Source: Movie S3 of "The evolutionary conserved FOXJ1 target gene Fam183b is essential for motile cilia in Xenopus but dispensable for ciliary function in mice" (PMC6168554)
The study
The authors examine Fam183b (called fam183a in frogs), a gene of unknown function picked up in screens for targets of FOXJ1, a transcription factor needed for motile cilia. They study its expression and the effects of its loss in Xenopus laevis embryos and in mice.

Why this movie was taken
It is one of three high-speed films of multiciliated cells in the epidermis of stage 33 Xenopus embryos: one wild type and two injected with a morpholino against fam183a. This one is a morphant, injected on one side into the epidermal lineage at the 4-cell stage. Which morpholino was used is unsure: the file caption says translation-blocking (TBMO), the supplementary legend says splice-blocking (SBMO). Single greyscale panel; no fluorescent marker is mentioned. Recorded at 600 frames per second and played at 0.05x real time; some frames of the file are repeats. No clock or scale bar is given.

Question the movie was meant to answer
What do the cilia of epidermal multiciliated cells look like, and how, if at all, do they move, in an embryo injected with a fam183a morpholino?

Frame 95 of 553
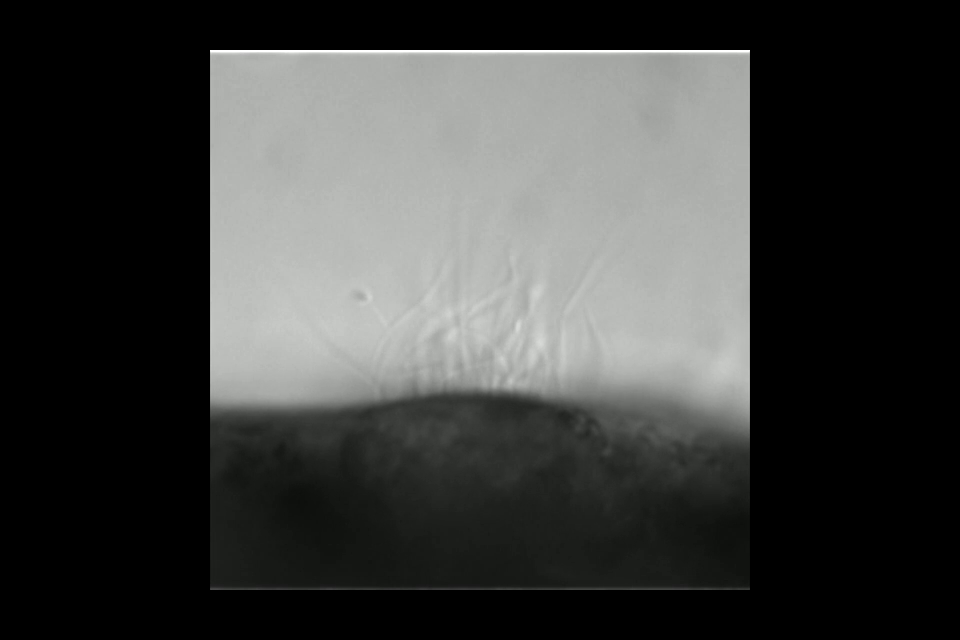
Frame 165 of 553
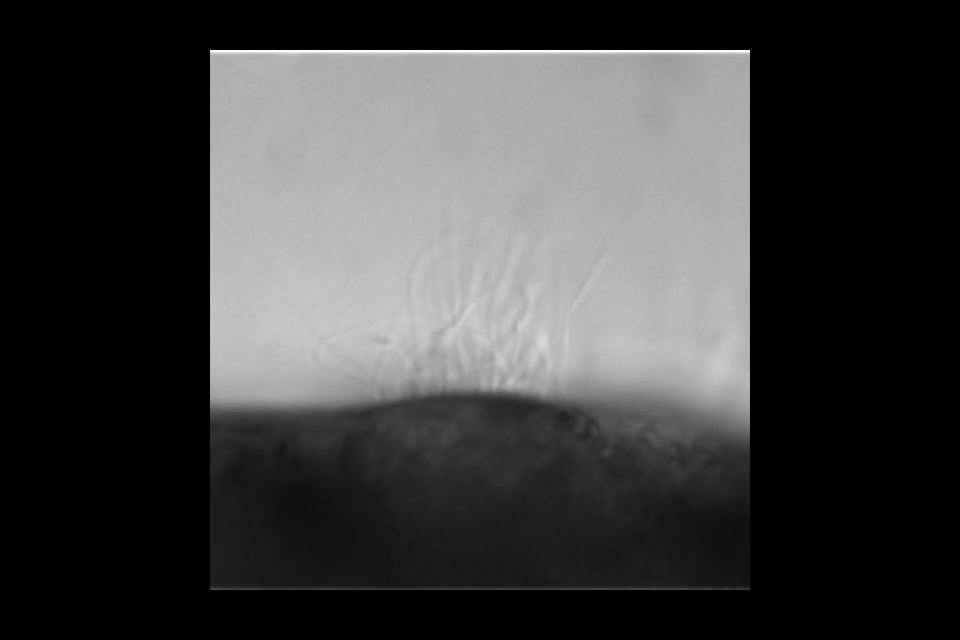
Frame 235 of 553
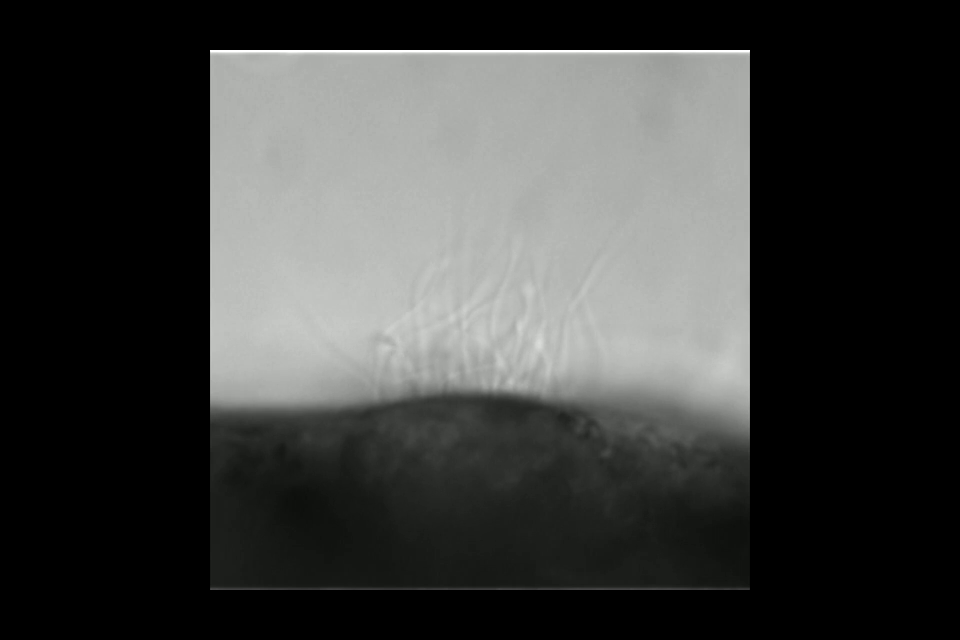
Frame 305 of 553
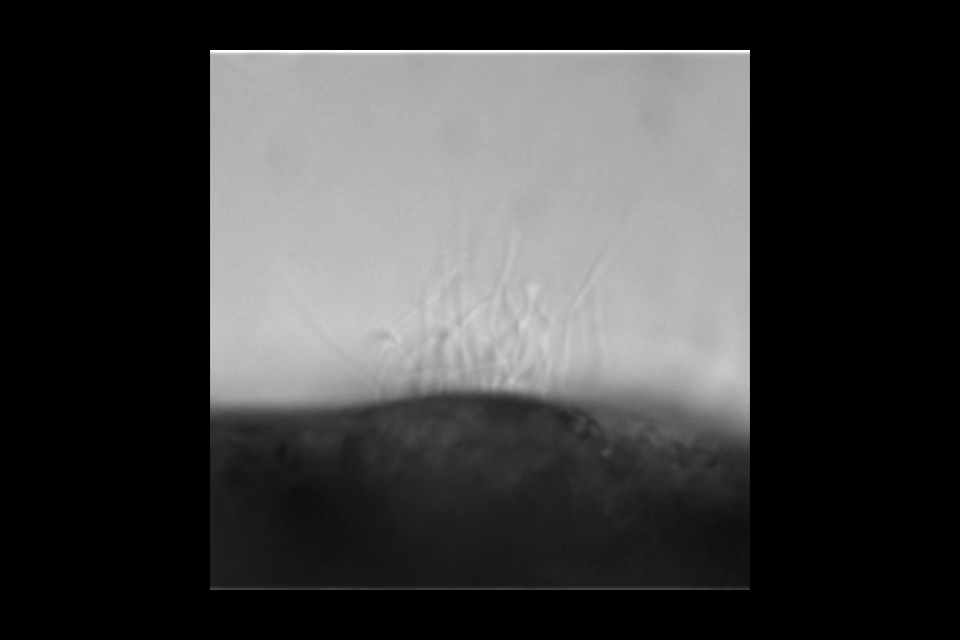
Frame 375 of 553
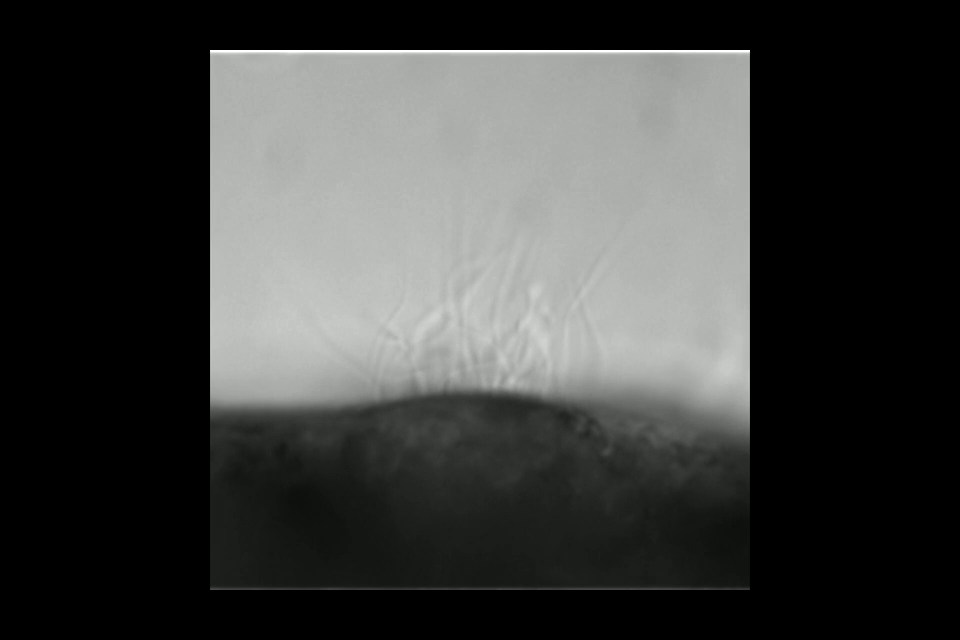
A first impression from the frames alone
One shaft makes rare, stereotyped excursions separated by long rests, a possible slow rhythm. Seen: the knob rises on a thin stalk in frames 95-111, again in 332-347, and again by 553. Between these it sits near one place while neighbouring cilia cycle many times. The notes put the starts near frames 77, 325 and 547, about 248 and 222 frames apart (roughly 0.4 s at the nominal rate). The first two excursions follow nearly the same path. In frame 363 the stalk appears as an outward line without a clear dark knob, and the knob is dark again in later frames. That fits a tip bent toward the viewer better than stuck material. Inference: one axoneme may sit near its threshold for beating and fire in slow, all-or-none bouts, or a neighbour may hold and periodically release it. Three starts are too few to prove a rhythm.

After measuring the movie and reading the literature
One cilium in a morphant cell beats rarely
In one frog skin cell injected with a Fam183a morpholino, one hair-like cilium rests for about a third of a second between strokes (two complete strokes and the start of a third filmed), while other parts of the same cell's tuft keep moving; why it rests is untested.

What cannot be tested here comes first. One cilium, one focal plane and less than a second of recorded time at the nominal 600 fps cannot show a rhythm, the three-dimensional shape, or that the morpholino is the cause.

What is seen is clear. A dark knob on the left flank of the tuft stays near one place for about 200 frames, climbs outward, fades, and is found again part-way along the shaft. This happens completely twice (frames about 76-117 and 326-368), and a third climb is cut off by the end of the film. The first reader's observation is right. The rests are not perfectly still, with a brief 6-px twitch near frame 280, and the two paths differ by 9 px RMS, so 'stereotyped' is too strong. The file is not looped and its faulty frames miss the events.

The knob is most simply a bend seen end-on. It lies about 60 px from the base at rest and reaches 119 px as the shaft straightens. After both complete events a faint line is visible beyond the new knob and then fades. That argues against stuck debris. It argues less firmly against a whole shaft tilting toward the viewer, because the streak measure is also somewhat negative at frames 500-520, where there was no reset, and because the tracker is programmed to look for the knob at rest.

A neighbour's role is open. Hooping shafts, which may be more than one cilium, sweep past nine times; five sweeps lead to no excursion, and starts are not closer to sweeps than chance (p about 0.9). Event 2 does start at a sweep, event 1 starts 10 frames after one, and both straightenings lie near sweeps, but the latter gives p = 0.015 only with times read by eye and 0.17 with detected peaks. Two or three events are too few.

The wild-type cell beats continuously as a whole, at about 18 Hz, and the other morphant cell is almost still, so the behaviour repeats in 0 of 2 other movies. Single cilia were not followed in the wild type. In this cell one of five sampled patches beats at 25 Hz, so the cell is not uniformly arrested.

The paper scores cells as normal, reduced or immotile (Fig. 3A d) and calls motility severely impaired. Immotile to slow, irregular beating is known in other Xenopus morphants (PMC11535434). What remains new is the detailed course of one rarely beating cilium. Longer films of many 'reduced' and wild-type cells at two focal planes would decide the rest.

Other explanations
(1) Whole-shaft tilt: the knob is the tip seen end-on and foreshortened; about 20%. Explains lengthening and fading; explains less well the line beyond the new knob. Still a rare stroke of one cilium. (2) Neighbour holds, triggers or releases it; about 16%. For: event 2 starts at a hoop (326 and 326), event 1 starts 10 frames after one (66), and both straightenings are near hoops: hand-read 111 and 358 against hand-read hoop onsets 110 and 359, or 114 and 359 by the contrast threshold. A 6-px twitch also follows the hoop at 272. Against: hoops at 37, 163, 211, 272 and 440 (5 of 9) lead to no excursion, and event 3 has no far hoop in the 100 frames before 542, or the 60 before 502. Circular-shift tests: starts p = 0.90-0.93 (event 3 taken as 542 or 544, not 502); ends p = 0.17 with detected hoop peaks and 0.015 with hand-read onsets, n = 2, after looking. With 2-3 events these tests are weak, so coupling is neither shown nor excluded. (3) Attached debris or swollen tip; about 3%: does not readily explain the fading and the return part-way along the shaft. (4) File artefact or loop; about 1%.

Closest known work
Nearest opened: PMC11535434 (matched passages): Xenopus Pa2G4 morphant multiciliated cells range from completely immotile to slow and irregular beating, with kymographs. Same tissue and kind of defect, different gene; left as new is only the frame-by-frame course of one cilium with long rests. PMC6168554 (opened, passages): same movie, scored per cell. PMC7616081 (opened, passages): noisy interbeat intervals in Chlamydomonas, more erratic under stress; the words pause, slip and stop gave no match. PMC6197291 (opened): 3D tip tracking of isolated tracheal cilia; no pauses found by the words searched. PMC4204823 (not opened, abstract): Spag6-null tracheal cilia beat slower and unsynchronised. All 10 searches used; a closer paper outside their reach is possible.

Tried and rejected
Global-minimum knob tracking locked onto the dark cell edge; replaced by a local tracker. Looped or spliced file: not supported. Neighbour sweeps as trigger of starts: no association, but weak test. Neighbour sweeps at the ends: depends on how times are read; open. Rhythm: not testable. Nearly constant bend speed, stated in my first draft: dropped, since the climb slows. Other regular cilia: of 5 hand-chosen patches only one gave a clear regular beat (25 Hz, peak 0.48); the others gave no reliable period. Slow arches in a kymograph were not assigned to single cilia.

